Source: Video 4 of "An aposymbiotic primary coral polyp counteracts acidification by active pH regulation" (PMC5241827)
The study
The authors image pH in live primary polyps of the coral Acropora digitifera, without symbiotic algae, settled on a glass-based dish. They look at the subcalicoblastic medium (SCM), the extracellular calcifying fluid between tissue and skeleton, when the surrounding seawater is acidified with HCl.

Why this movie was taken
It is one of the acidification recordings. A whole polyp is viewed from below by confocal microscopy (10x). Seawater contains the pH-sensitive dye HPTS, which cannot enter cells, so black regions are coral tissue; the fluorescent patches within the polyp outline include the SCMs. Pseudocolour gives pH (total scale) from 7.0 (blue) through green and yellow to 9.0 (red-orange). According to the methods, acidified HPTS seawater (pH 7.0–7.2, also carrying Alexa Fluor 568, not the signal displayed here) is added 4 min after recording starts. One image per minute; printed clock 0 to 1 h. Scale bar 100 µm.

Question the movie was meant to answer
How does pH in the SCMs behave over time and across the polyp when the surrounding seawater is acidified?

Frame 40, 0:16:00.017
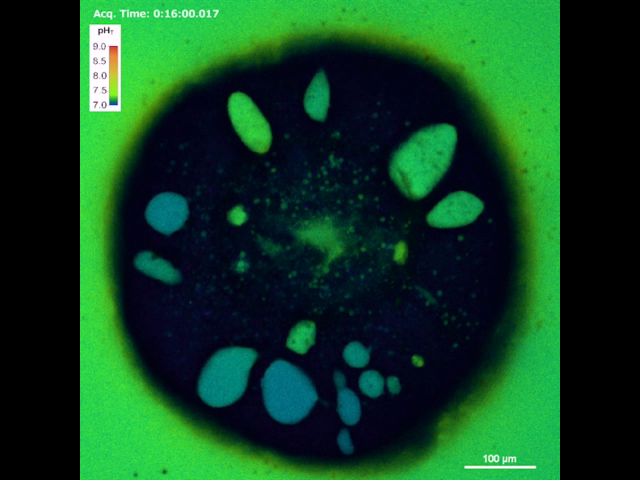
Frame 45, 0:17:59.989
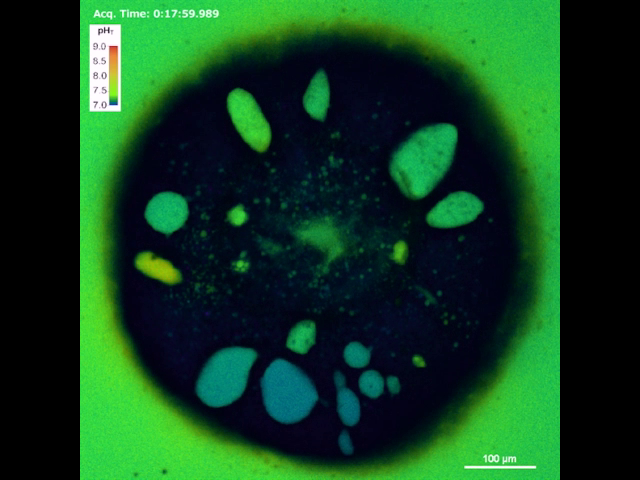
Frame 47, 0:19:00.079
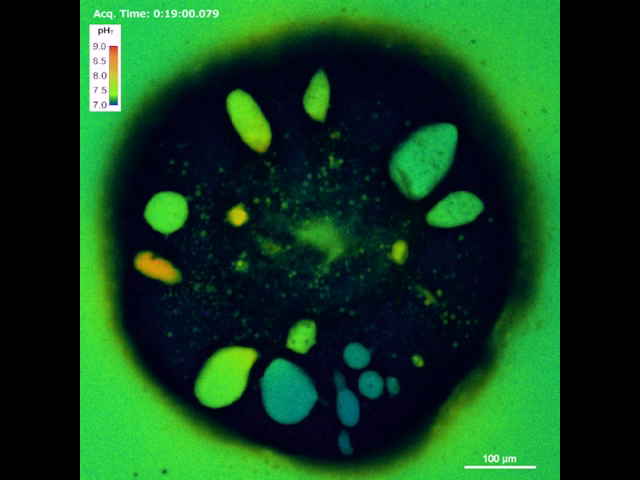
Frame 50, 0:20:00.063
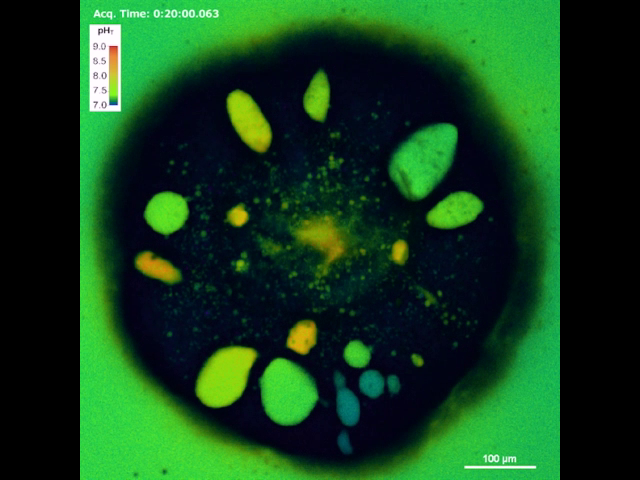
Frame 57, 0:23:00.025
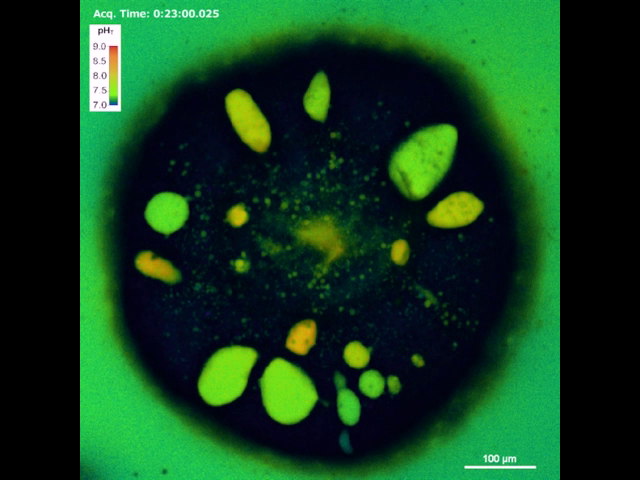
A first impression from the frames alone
A spatially ordered wave of SCM re-alkalinization crosses the polyp while seawater stays acidic. Seen: after about 5 min near or below seawater pH, the slender marginal pocket jumps first (minutes 17-18). The round inner pocket and adjacent marginal pockets follow at 19, the central patch and the pocket beside the twins at 20, and the cluster and far pockets at 20-21. Pocket outlines are mostly unchanged, so bulk fluid exchange is unlikely. Established: diffusion between closed pockets through tissue would not give jumps of 0.6-0.9 unit in one frame. Inference: a signal passing from cell to cell (calcium, gap junctions or nerve net) may switch on proton removal or bicarbonate supply. At roughly 100-200 µm per minute it is slower than typical epithelial calcium waves, so a slower relay, or a signal plus a response delay, is possible. A coordinated transport wave is not part of the background and would mean that SCM pH is regulated at tissue level, not only pocket by pocket.

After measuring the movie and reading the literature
PH recovery wave, already the paper's headline
In one baby coral given acid, the fluid pockets under its tissue recover their pH one after another from left to right within about three minutes; this is real, and it is what the source paper itself reports as its "pH wave".

Corals build skeleton in small fluid pockets beneath their tissue, kept more alkaline than seawater. Here acid is added at 4 min, the pockets lose their alkalinity, several fall below the seawater, and then they recover. The first reader saw the recovery cross the polyp as a wave. 

The wave is real in this one polyp. Of 19 pockets and patches measured, 18 recover clearly between minutes 17 and 21. The slender left pocket reaches half recovery at 17.7 min, neighbours at 18.2-18.6, and the lower-right cluster at 19.9-20.6. Timing follows distance from the first pocket (rho 0.80), at about 3 µm/s. With the source re-chosen in each shuffle p is 0.0002; with neighbours merged it is 0.002-0.015. Pocket size and the order in which pockets first lost pH do not explain it. 

Some results go against a simple front. The top, inner-right and dot pockets are early for their distance. More acid pockets are later for theirs, so local state matters too. Two pockets gain about 10% in outline as they recover. The crossing spans only about four images. 

The other acidified polyp with pH imaging shows no wave in 6 of 6 pockets, and the unacidified polyp none. The paper counts 4 of 19. So this belongs to some acidified polyps only. 

The best explanation is a signal relayed through the tissue that starts proton removal or base supply pocket by pocket. The order and speed are seen; the signal, its carrier and the transporter are untested. The authors could not record calcium. Bulk replacement of fluid is not indicated, since their Alexa traces do not fall during the wave. 

None of this is new. The abstract, Results, Fig. 3a-d and movie legend report this wave in this polyp, with its front drawn minute by minute, a speed of 1-6 µm/s, and the calcium, gap-junction and tissue-level proposal. What I add is the statistical test. 

One thing is not in the text: the polyp rim draws in by about 22 µm as pH collapses and re-extends by minute 20. But it moves first opposite the wave's origin, and Movie 3's rim extends suddenly without any pH step. That weakens a link. Pulsing of SCM pockets is already known in this system (PMC5627507). 

Deciding test: calcium and pH imaged together every few seconds, with and without gap-junction block, in several wave polyps.

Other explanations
1. Each pocket recovers on its own, timed by size, acid state or exposure order, and position is coincidental: about 0.15. Tested in a check. Against: size and order of the pH fall do not explain the rise, and distance keeps t above 5 in every model. For: pre-wave acidity contributes (t = 3.3) and only one polyp is available. Depth of load or dye concentration could not be tested.

2. Polyp movement or gastric fluid flow alters the pockets in sequence: about 0.12. For: the blurred rim drew in by about 16 px (22 µm) from minute 6 to 10 and re-extended to a peak at minute 20; two outlines grow by about 10% on recovery. Against: the rim moves first on the right and upper right (minute 16), opposite to the pH order; 5 of 12 rim sectors hardly extend (below 5 px) at minute 20; the rim of Movie 3 also extends suddenly at about image 23 with no pH step in its pockets.

3. Alkaline seawater front, focus change or display artefact: below 0.05. Against: no ordered front in six patches, ratio imaging, and the same wave plotted from the authors' own ratio data.

4. Passive diffusion of base between pockets: below 0.05. Against: steep steps far from the source, with distant pockets ending higher than nearer ones. No diffusion model was fitted.

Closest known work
PMC5241827 (source, opened): same movie, event, direction, frames, speed range and proposed signal. Left as new: only the 18-pocket test of order against distance and other predictors, a re-analysis of a published result. 
PMC5627507 (opened by passages; same system): pulsing of small SCM pockets in calcein; no pH wave in the passages read. 
PMC3103511 (opened by passages): pH under Stylophora tissue; no match for wave or oscillation. 
PMC6379376 (opened by passages): pH regulation in three acidified corals; cites the source; no wave in the matches. 
PMC6312409 and PMC5640625 (listing only, not opened): intercellular calcium waves in cochlea and astrocytes, a general kind of relay.

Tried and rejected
Absolute pH from the on-screen bar: disagrees with Fig. 3c at low pH. Fixed-threshold area: follows brightness, replaced by a relative threshold. Size and order of pH fall as causes: no. Pre-wave acidity: not alone, but yes beside distance, correcting my first draft. Seawater front: none. Waves in Movies 1 and 3: none. Rim movement as driver: not supported, since Movie 3's rim extends without a wave. Later second rise at minutes 24-34: seen in several pockets, order not tested.

